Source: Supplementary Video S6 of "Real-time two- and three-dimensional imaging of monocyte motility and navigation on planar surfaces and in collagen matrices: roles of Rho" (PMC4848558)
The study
The authors film primary human blood monocytes on flat surfaces and in loose or dense collagen type I gels, in gradients of the chemoattractant fMLP, and use inhibitors to test what Rho, ROCK and nonmuscle myosin II signalling do in their movement.

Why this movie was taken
It is the 3D chemotaxis assay in a loose gel (0.8 mg/ml collagen); the text cites it for control cells, without inhibitor. Monocytes were pre-labelled with Alexa Fluor 488-conjugated anti-CD14 antibody (green); the collagen is not labelled. The cells are in the narrow channel of a chemotaxis slide, with fMLP added to one of the two reservoirs; the side it is on is not marked in the frames. Single-panel time-lapse epi-fluorescence at 37 °C. Focus was set on cells touching the slide bottom, so cells at other depths are out of focus. Field 400 x 600 µm; about 4 h in about 60 frames, so about 4 min apart. No clock or scale bar is printed.

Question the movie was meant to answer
How do monocytes in a loose collagen gel behave over time in an fMLP gradient, and does any movement have a preferred direction?

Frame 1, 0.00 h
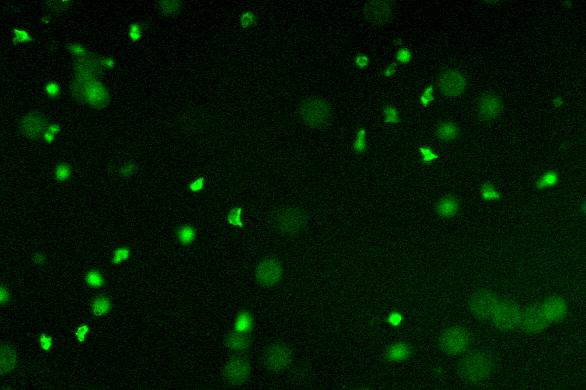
Primary human monocytes, marked by antibody on surface CD14, sit in a loose, unlabelled collagen mesh while an fMLP gradient lies across the channel. From other work, monocytes sense this bacterial-type peptide through formyl peptide receptors, G-protein-coupled receptors that bias Rac- and Cdc42-driven actin assembly toward the up-gradient side, while RhoA, ROCK and myosin II contract and retract the rear. In a loose gel, leukocytes can often squeeze through the pores with little adhesion or matrix digestion. These are uninhibited cells, so the movie tests whether that machinery yields a shared direction of travel or just random wandering.

At the start, the monocytes are scattered singly or in small groups through several depths. Those at the slide bottom are sharp, while the large faint discs are cells higher in the gel, their apparent size and roundness coming from defocus. Many in-focus cells are already angular, lobed or fan-shaped, such as the half-moon cell with two pointed corners in the close-up, which suggests that their cortex is active and probably protruding; others are still compact and round. Their outlines point in no obvious common direction, and one frame cannot show migration or which reservoir holds the fMLP.

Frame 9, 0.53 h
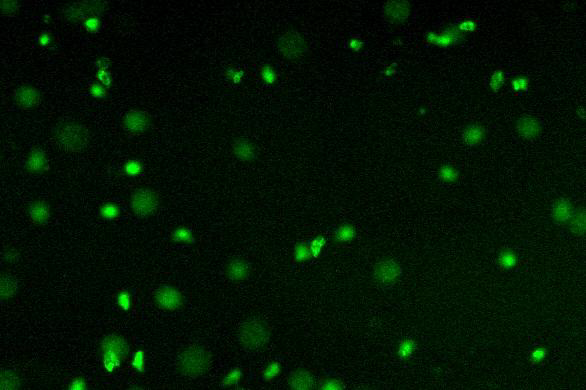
The monocytes are crawling vigorously through the loose gel: within half an hour nearly the whole population has rearranged. A few small, dim CD14-positive particles stay exactly where they were, so stage drift is not moving the cells. Where neighbours can be matched, they shift roughly 10-25 µm in about 4 min, several µm/min.

Their outlines also switch repeatedly between compact, lobed and fan-shaped, supporting the earlier idea of an active cortex. Actin-driven protrusion, with Rho-ROCK-myosin II contraction squeezing the body and freeing the rear, could explain this. Small groups form and then break up, so the contacts look transient. Some cells blur as they move, probably by climbing off the slide bottom into the gel.

A shared heading is already present, though loose. The first step shows no clear preference, but from about 8 min onward steps toward one long side of the field (the top) outnumber steps the opposite way by at least two to one, while left and right steps balance. Net advance is only about 1-2.5 µm/min because cells often step sideways, and trading depths makes individual identities uncertain. So early a bias suggests that the presumed fMLP gradient was already largely in place and needed only minutes to be read.

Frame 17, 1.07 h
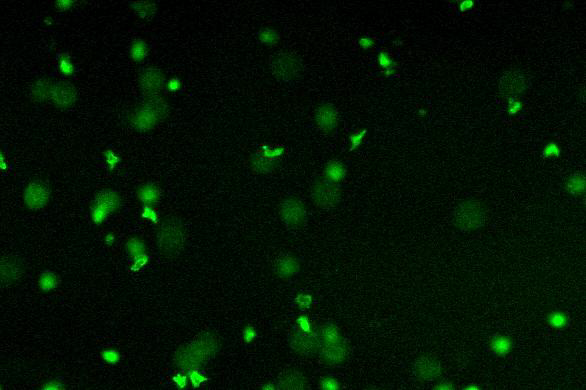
The monocytes hold and tighten their shared bias: most cells I can follow crawl toward the same long side of the field (the top), with sideways detours, and steps directly backward are now rare. Two on the sparser right half advance roughly 110-135 µm net in 32 min, about 3.5-4 µm/min, and much of the dense lower-left group shifts the same way. This fits chemotaxis, although the fMLP side is unmarked.

The stationary particles could be stuck to the slide, so they rule out stage drift better than gel movement. Active crawling is still favoured, because the cells advance unevenly and keep switching between compact, angular and spindle shapes. One monocyte stretches to nearly 50 µm and then shortens, probably a delayed rear release.

Receptor signalling probably keeps renewing actin protrusions on the up-gradient side while Rho-myosin contraction brings up the rear. One advancing cell blurs, suggesting that it climbs as it migrates.

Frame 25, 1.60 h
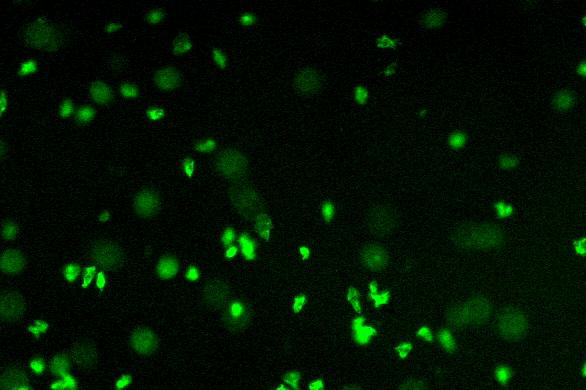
The monocytes keep migrating toward the same long side (the top), so the bias noted earlier is holding up. The likely path of one cell in the lower right covers about 140 µm in 32 min, a little over 4 µm/min. More cells appear from the opposite edge and fill the formerly sparse lower right, while others leave at the top, so the field is probably sampling a stream of cells up the presumed fMLP gradient.

One cell near the top hints at how a step may work: it stretches with a broad leading end and a thin tail behind, and 4 min later a tailed cell sits at the edge about 45 µm away. That is probably the same cell, although another was already at that spot. Presumably actin extends the front before Rho-ROCK-myosin II contraction frees the rear. Loose groups form near the middle but regroup within minutes, arguing against stable cohesion.

One particle stays fixed. Another small, dim body wanders about 35 µm sideways and back within the 32 min and ends only about 20 µm nearer the top, so it is probably a weakly motile fragment or small cell, or is nudged by passing cells, and does not report smooth gel movement. At least one irregular CD14-positive object stays put, so not everything labelled responds.

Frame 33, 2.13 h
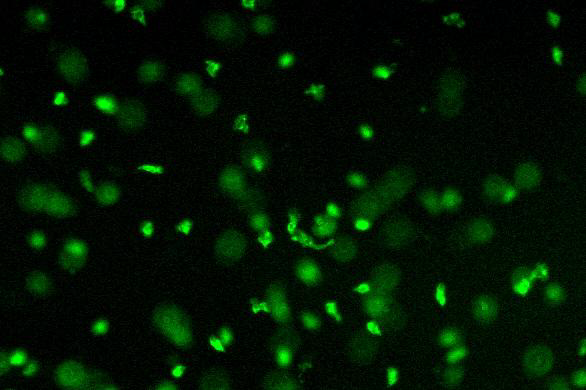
The monocytes keep migrating toward the same long side, and the stream is thickening as newcomers from the opposite edge fill the middle and lower right. It is also running at its quickest so far: the population's net advance reaches about 3-4 µm/min, against 1-2.5 µm/min in the first half hour. One right-hand cell, followed tentatively, covers about 100 µm in 32 min, while some left-hand cells appear faster. The small fixed particle has not moved, so this is still best read as crawling rather than drift. Sustained bias after two hours suggests that the presumed fMLP gradient still steers the cells and that their receptors have not fully desensitized.

The bright central group advances too, but its members spread and change partners, so they probably share a cue rather than adhere stably. Near the middle, a hooked cell advances and ends as a curved form about 45 µm long with a thin process, perhaps a rear awaiting Rho-myosin release; a touching neighbour could exaggerate its length.

More blurred cells now lie above the slide bottom, so the stream occupies several depths. Whether they climbed or arrived there is unclear.

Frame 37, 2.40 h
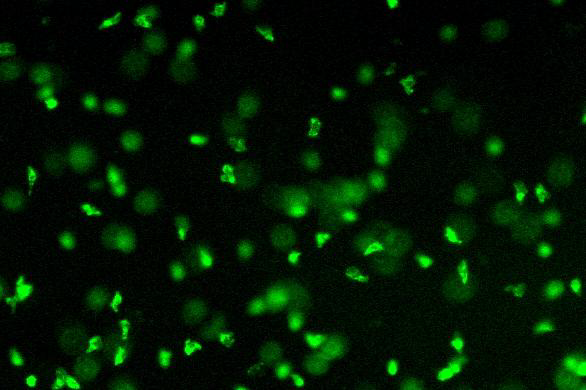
The monocytes keep crawling toward the same long side of the gel, and many angular cells now crowd the lower-left part of the stream as newcomers arrive from the opposite edge. The guidance cue, presumably fMLP, therefore still biases them. The fixed particle has not moved, so drift remains unlikely.

The hooked monocyte supports the earlier rear-release idea: its likely match is compact within 4 min and has moved forward, with no thin process behind it. Rho-ROCK-myosin II contraction could have pulled that tail in, though the crowded neighbours leave the match uncertain.

Another central cell, also a tentative track, covers about 70 µm in 16 min, roughly 4.5 µm/min. It goes from a wedge with a trailing point to a forked shape, then compacts. The fork is probably two protrusions competing around collagen fibres, with contraction withdrawing one; the unlabelled matrix cannot confirm this.

Blurred clusters still regroup from frame to frame, and some apparent contacts may be only overlap between depths.

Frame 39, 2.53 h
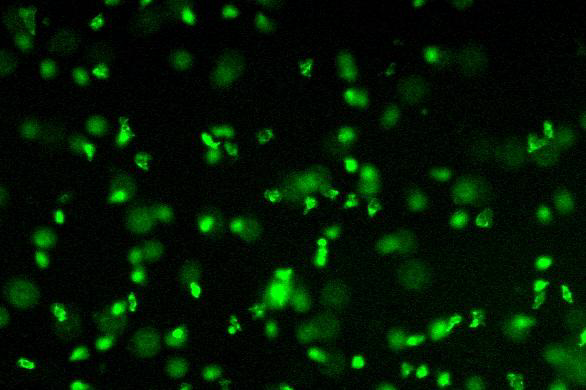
The monocytes keep advancing toward the same long side, but not all at the same pace. One likely track near the middle goes from wedge to compact to angular while gaining about 40 µm in 8 min (5 µm/min). Another changes from lobed to crescent to elongated over a similar distance, drifting sideways as it advances. The irregular, stationary CD14-positive object and the small fixed particle have not moved, which still argues against stage drift.

The bright cluster in the lower centre, by contrast, moves forward less than about 10 µm, although its outline changes from oblique to upright. Its cells may be stalled by crowding or dense matrix, or arrivals may be replacing departures; overlap between depths hides which.

Several small, sharp monocytes have appeared along the entry edge at lower right, so recruitment into the field continues. Repeated shape change without loss of heading suggests that the presumed fMLP signal biases where actin protrusions persist, while Rho-myosin contraction brings the rear along.

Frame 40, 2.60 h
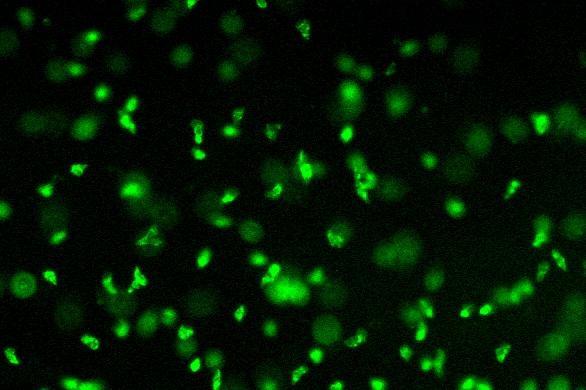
The monocytes keep crawling toward the same long side, but unevenly. A sharp cell left of the bright cluster probably gains 30-35 µm in 4 min (about 8 µm/min, if the match is right), and another near it about 14 µm. The blurred cell just below the cluster and the fixed particles stay put, which again argues for self-driven movement.

The cluster still barely advances, but it changes from upright to broad, and separate cells now lie along its front and sides. This fits arrivals and departures replacing each other better than one stalled, cohesive mass, although overlapping depths could mimic it.

Front shapes vary: one central monocyte points a thin process along the heading, while a cell to the left has three prongs. The first probably has one dominant actin protrusion threading a pore; the second may be exploring several paths before myosin II contraction withdraws the losers. More sharp cells along the entry edge suggest that recruitment continues.

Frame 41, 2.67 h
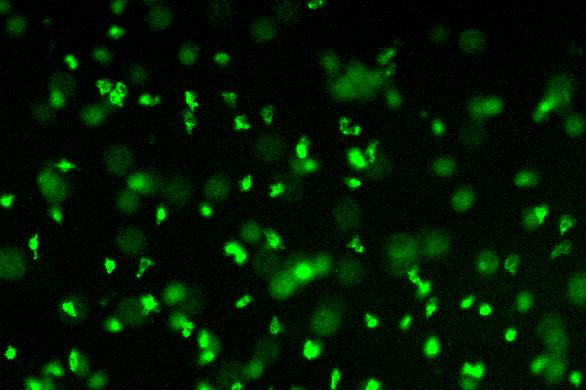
The monocytes keep crawling toward the same long side, and one step of that crawl is now readable. The central cell that pointed a thin process ahead has moved its body about 19 µm, to roughly where the tip lay 4 min ago, and already has a shorter process in front. This supports the dominant-protrusion idea: actin probably pushes through a pore first, then Rho-ROCK-myosin II contraction brings the bulky body through.

A ragged cell to the left gains about 15-18 µm and becomes a broad front with one thin tail. Its tail end moves about as far as its front, so the rear is keeping pace although the tail persists.

The bright cluster is only partly clearing: it spreads into about three blurred lobes strung obliquely, more across the heading than along it. Its brightest part now lies about 20 µm farther on, while the rearmost lobe stays where the cluster sat, so some members move off and at least one may be held back. The short chain to its upper right also separates, again favouring transient contacts over cohesion, though depth overlap could contribute. The small fixed particle near the exit edge has not moved.

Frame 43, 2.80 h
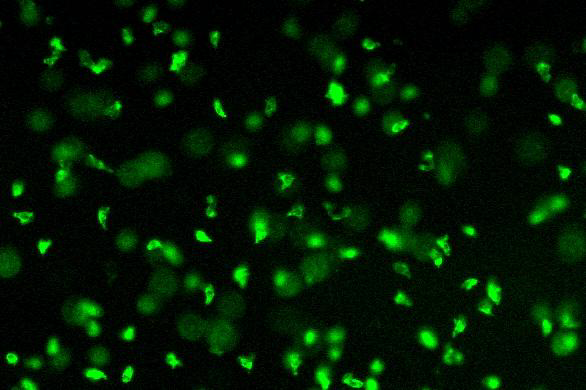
The monocytes keep moving up the presumed fMLP gradient, and a loose set at lower right shows this well. In the first 4 min, six probable matches all advance about 15-30 µm (4-7 µm/min) with small sideways differences. They stay separate, so parallel steering by one shared cue explains this better than cell-cell adhesion.

The population is not uniform: a blurred cell at the far left stays in place, as do the fixed particles near the exit edge. It may be unresponsive, trapped or dying.

The bright cluster has now broken into separate blurred bodies, and the large clump near the exit edge has apparently split in two, strengthening the case for transient crowding over cohesion.

A monocyte at upper left has stretched obliquely to about 35 µm. If my match is right, its thin tail still ends where the cell sat 4 min ago, suggesting that actin-driven extension has outpaced Rho-ROCK-myosin II rear retraction.

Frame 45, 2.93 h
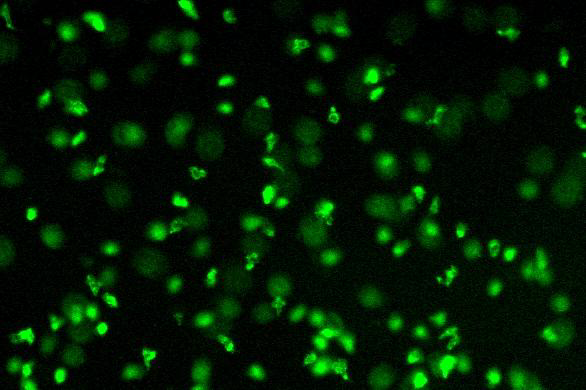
The monocytes still climb the presumed fMLP gradient, and the loose lower-right set keeps its shared heading while its members reshape independently. One likely track goes from a ragged wedge to a crescent to a lobed body while gaining about 50 µm in 8 min (6-7 µm/min). This supports a persistent internal compass: receptor signalling probably keeps favouring up-gradient actin protrusions even as individual lobes form and collapse.

A neighbour shows apparent rear retraction. Midway it has a broad front and a tapered rear; its probable match 4 min later is a compact oval about 28 µm farther on, with no visible tail. Rho-ROCK-myosin II contraction could do this, though the cell may also have turned or changed depth.

More compact and blurred cells crowd the lower centre near the entry edge, so recruitment seems to continue. The fixed particle near the exit edge stays put, and the blurred far-left cell shifts only about 10 µm, so stage drift cannot explain the advance.

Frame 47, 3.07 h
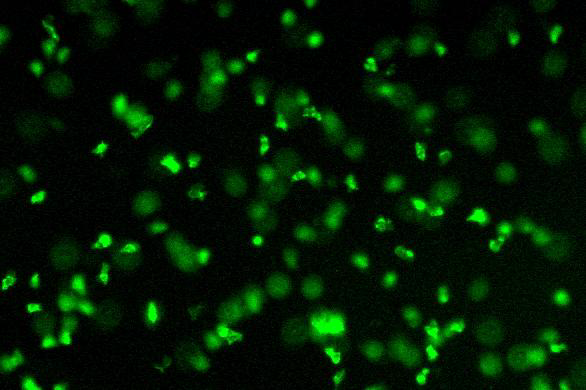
The monocytes are still migrating up the presumed fMLP gradient, each at its own pace. Two fairly isolated neighbours near the exit edge on the right give one of the cleaner comparisons so far: over 8 min one gains about 50 µm (roughly 6 µm/min) and the other only about 27 µm, most of it in the second half, as its outline goes from oblong to angular and back. A shared heading with unequal, uneven steps suits cells that read one cue but each run their own cycle of actin protrusion and Rho-myosin rear retraction. A large defocused cell on the right probably advances about 40 µm too, so the bias seems not to be confined to the slide bottom.

One round, blurred cell left where the earlier bright cluster stood stays within about 5 µm as others pass, so bulk flow is not carrying the stream.

The object closest to the exit edge remains fixed, but a small particle farther in, stationary for over two hours, now sits about 15 µm back toward the entry edge after cells crowded past it. The crawlers may be hauling collagen rearward as they pull forward, as traction from cancer cells can permanently deform such gels (PMC5635002); a passing cell could also have pushed the particle.

In the lower centre, two bright bodies converge into one broad mass while an angular cell behind them separates. The cluster's earlier break-up was therefore not final: crowding re-forms as well as dissolves, although overlap between depths could mimic a merger.

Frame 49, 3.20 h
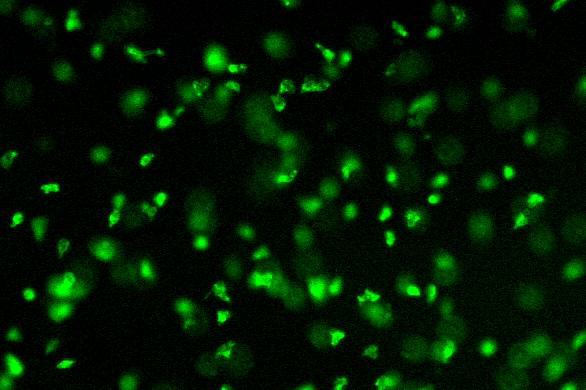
The monocytes keep climbing the presumed fMLP gradient, but pace differs widely among cells sharing that heading. One tentative track at right runs nearly straight for about 55 µm in 8 min (7 µm/min), and an isolated compact cell at far right gains about 30 µm. A compact cell beside a blurred neighbour, left of centre, gains only about 14 µm. A common cue seems to set direction, while each cell's speed probably depends on its own protrusion-contraction cycle, local pores and contacts.

The bright lower-centre mass also moves, probably by about 35-40 µm in two similar steps. It turns oblique, then narrows into a compact body beside a smaller one, so the crowding is not a fixed barrier. The particle that had slipped toward the entry edge is now a further 5-10 µm back, which again suggests local tugging or pushing on the gel.

Near the exit edge at upper left, a monocyte now spans about 40 µm across the heading, its body joined to a knob-ended thread. This may be an unretracted tail awaiting Rho-ROCK-myosin II contraction or a sideways probe through a pore; a second small cell at the tip is also possible.

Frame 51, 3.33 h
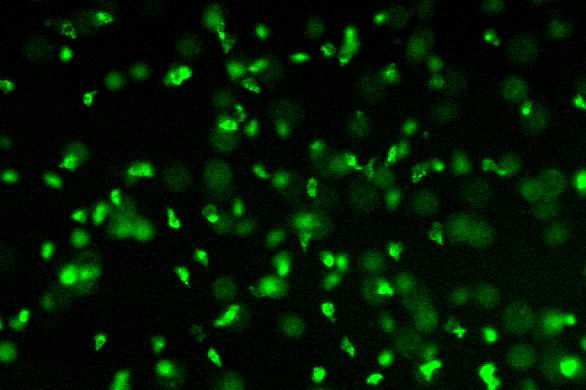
The monocytes keep migrating up the presumed fMLP gradient, and their shapes now show that heading too. Several sharp cells in the centre and lower half are broad in front and taper behind, unlike the unaligned outlines at the start. Actin-rich fronts probably persist up-gradient while Rho-ROCK-myosin II contraction draws in the rears.

Two lower-right neighbours, likely matched throughout, cover about 60 and 45 µm in 8 min, both faster in the second half. The quicker one goes from oval to triangular to tapered, without losing its heading. A cell with granular CD14 signal gains about 50 µm more evenly; the granules could be clustered or internalised receptor-antibody. The particle near the exit edge stays fixed.

The knob-ended thread at upper left is gone within 4 min, leaving shorter, ragged cells nearby. It may have retracted, or two touching cells may have separated. Farther right, fine branched processes now link or overlap sharp bodies, perhaps tails or probes between fibres.

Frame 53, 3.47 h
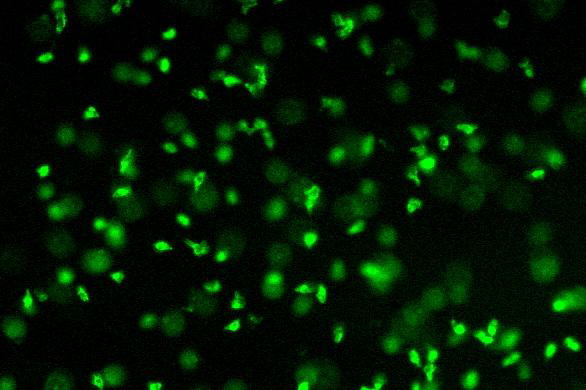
The monocytes are still climbing the presumed fMLP gradient, and one pair shows how differently neighbours read out that cue. At upper left, a sharp cell overlapping a blurred one probably gains about 45-50 µm in 8 min (around 6 µm/min), going from lobed to ragged and tapered to broad and triangular. Its blurred neighbour gains only about 20 µm. They separate, so they were probably overlapping at different depths or touching only briefly.

Left of centre, two touching cells briefly extend thin arms in several directions. Within 4 min that star shape has resolved: one compact oval lies about 20 µm ahead, while a tapered cell and a branched cell sit near the old position, though who became whom is uncertain. Competing actin protrusions, later withdrawn by Rho-ROCK-myosin II contraction, could explain one cell advancing while another stays branched.

The fine processes linking bodies right of centre are also gone within 4 min, which suits transient probes or tails. Many small, sharp monocytes now occupy the lower right, so recruitment from the entry side continues.

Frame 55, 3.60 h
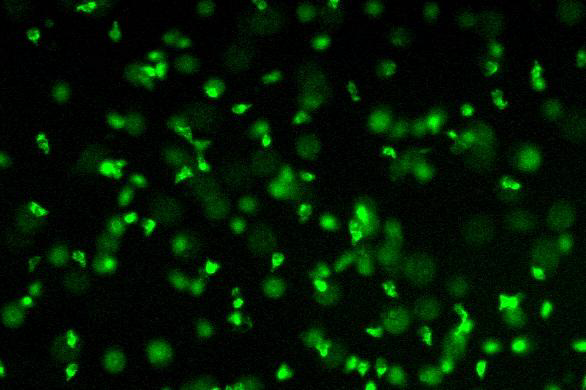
The monocytes are still migrating up the presumed fMLP gradient, but individual cells follow it loosely. A fairly isolated cell at the left probably gains about 28 µm in 8 min, only about 7 µm of it in the first half, going from compact to ragged to tapered. It may have probed with actin protrusions before committing to a step. In the sparse right half, one sharp cell, if my match is right, slips about 25-30 µm sideways and slightly backward: the bias is statistical, and a cell may detour around fibres.

At lower right, a monocyte midway through the interval trails a thin tail, about 45 µm overall if the body at its tip is separate. Its probable match 4 min later extends a narrow process ahead, with no clear tail, consistent with Rho-ROCK-myosin II retraction, though an overlapping blurred cell could hide it.

The bright lower-centre mass disperses within 4 min, while left of centre several sharp cells now form a branched chain, so contacts keep turning over.

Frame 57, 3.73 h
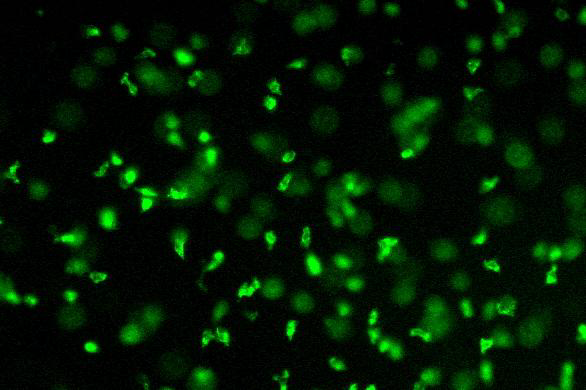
The monocytes still climb the presumed fMLP gradient, and two central neighbours show front and rear working out of phase. One first loses its pointed tail while its body gains only about 5 µm, then advances roughly 20 µm in the next 4 min, tapering again. The other, if my match is right, barely moves at first, then extends its front about 13 µm while a faint, thin tail stays near its old position, making it roughly 43 µm long. Rho-ROCK-myosin II contraction may have cleared the first rear but not yet the second; the faint tail could also be shed membrane.

Pace still differs locally: a bright cell gains a steady 22 µm in 8 min, while a round, blurred neighbour stays put, again arguing against bulk drift and perhaps marking a trapped or unresponsive cell.

The branched chain breaks up within 4 min. Near the entry edge, however, two ragged cells advance about 27 µm side by side, so some neighbours briefly travel together.

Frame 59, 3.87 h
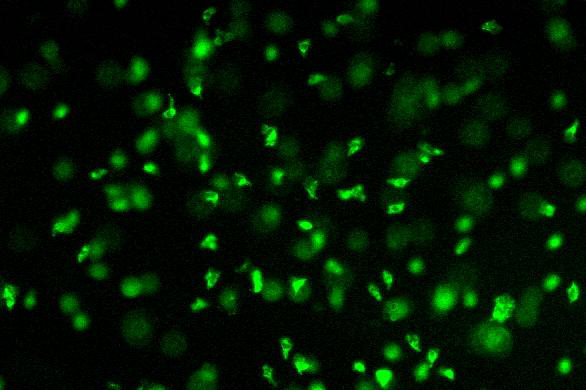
The monocytes are still crawling up the presumed fMLP gradient near four hours, in bursts. Two central neighbours, if my matches are right, gain about 8 and 14 µm in the first 4 min, then about 32 and 35 µm in the next. The cue probably sets their heading, while pores and each cell's own protrusion-contraction cycle set the pace. A round, blurred cell close by stays put again, as does the particle near the exit edge, so bulk flow still cannot explain the advance.

The long-tailed cell left of centre shortens as its body advances about 11 µm, leaving a faint separate piece behind. Rho-ROCK-myosin II contraction may have pulled in most of the tail; the piece could be its out-of-focus end or shed membrane.

The oblique bright mass near the exit edge on the right separates into dimmer, blurred bodies, consistent with transient crowding. Small, sharp cells along the entry edge suggest that recruitment, and probably the guiding gradient, persists.

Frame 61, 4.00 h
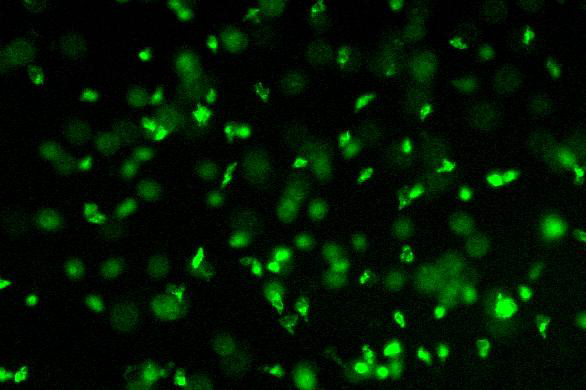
The monocytes are still climbing the presumed fMLP gradient at four hours, so the bias persists to the end of what I can see. Near the lower-right entry edge, four likely matches keep the same heading but gain about 17, 23, 24 and 46 µm in 8 min (roughly 2-6 µm/min), showing again that direction is shared and pace is not. One slows from about 18 to 6 µm per 4 min, probably between protrusion-contraction steps.

A bright mass beside them briefly crowds, then resolves into several compact bodies within 4 min, consistent with temporary contact or depth overlap. A ragged bright body farther forward compacts in place, showing that shape change need not produce travel. Left of centre, a tentative match goes from curved to oval to a 30 µm spindle, moving obliquely, perhaps squeezing through a pore.

Overall, uninhibited monocytes show sustained directional migration in loose collagen. This fits receptor-biased actin protrusion with Rho-myosin rear retraction, but neither the gradient nor those molecules are visible here.

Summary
Uninhibited CD14-labelled monocytes crawl through loose collagen, presumably by actin protrusion at the front and Rho-ROCK-myosin II contraction at the rear; in other work, THP-1 monocytes in confining channels concentrate myosin at the rear as they move (PMC11068741). At 0.00 h they were scattered through several depths, many already angular, with no common orientation. Within about 10 min they showed a loose bias toward one long side of the field, and this persisted to 4.00 h. Net advance of the population was about 1-2.5 µm/min in the first half hour, peaked at about 3-4 µm/min near 1.9-2.1 h, and was roughly 2 µm/min after 3 h, when crowding makes it least certain. Many individually followed cells gained 3-7 µm/min, unevenly, with pauses and sideways detours.

Newcomers entered from the opposite edge while others left. The number of detectable bright cells stayed near 50 for the first hour, nearly tripled by about 2.9 h, then levelled off. Blurred cells advanced too, so the stream spanned several depths. Clusters formed and dissolved within minutes, and some cells extended processes or tails that later disappeared. Fixed particles rule out stage drift. Unequal advances, and one round cell that stayed within roughly 10-15 µm from 2.80 h to the end while others streamed past, argue against bulk flow.

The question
The movie answers the question partly. It clearly shows that monocytes stay motile for about four hours and prefer one direction, toward the top long side. The bias is absent in the first 4 min step, clear from about 0.13 h, and present in every later stretch, with sideways steps balanced and backward steps uncommon. It is statistical: at 3.60 h one likely match slipped sideways and slightly backward. The companion assay on a flat surface shows the same heading.

It does not by itself prove chemotaxis to fMLP, because the fMLP side is unmarked and no gradient-free or reversed-gradient control is shown. Blurring, crowding and 4 min sampling make many tracks tentative, and Rho, ROCK and myosin activity are not visible.

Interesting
1. Shared direction appeared within about 10 min, then net advance strengthened until about 2 h. The gradient may have steepened, or more cells may have polarised. Confidence is high in the early bias, moderate in the later rise, low in its cause. Image a fluorescent tracer of similar size alongside automated 3D tracks, and vary when fMLP is added.

2. Some cells seem to advance in steps. At 2.60-2.67 h a body reached the place where its thin process had pointed; at 3.73 h neighbours' fronts and rears seemed out of phase. Pore passage may set this rhythm. Confidence is moderate. Film actin, myosin II and collagen together every few seconds, with ROCK inhibition and altered pore size.

3. Monocytes repeatedly crowded and separated within a continuing stream, for example at 2.80, 3.07 and 3.60 h. This could be chance traffic, shared low-resistance paths, or relay signalling such as leukotriene B4, known in neutrophils (PMC8262914). Confidence is high in the turnover of apparent groups, low in real contact or relay. Use confocal 3D tracking, compare encounters with a random model, and block relay receptors.

4. A particle fixed for over two hours was displaced about 25 µm against the stream between about 2.7 and 3.2 h, while another about 60 µm away stayed put. Crawling cells may drag collagen rearward locally, or one may have pushed the particle. Confidence is moderate in the shift, low in its cause. Embed tracer beads, image the fibres, and repeat with myosin II inhibited.

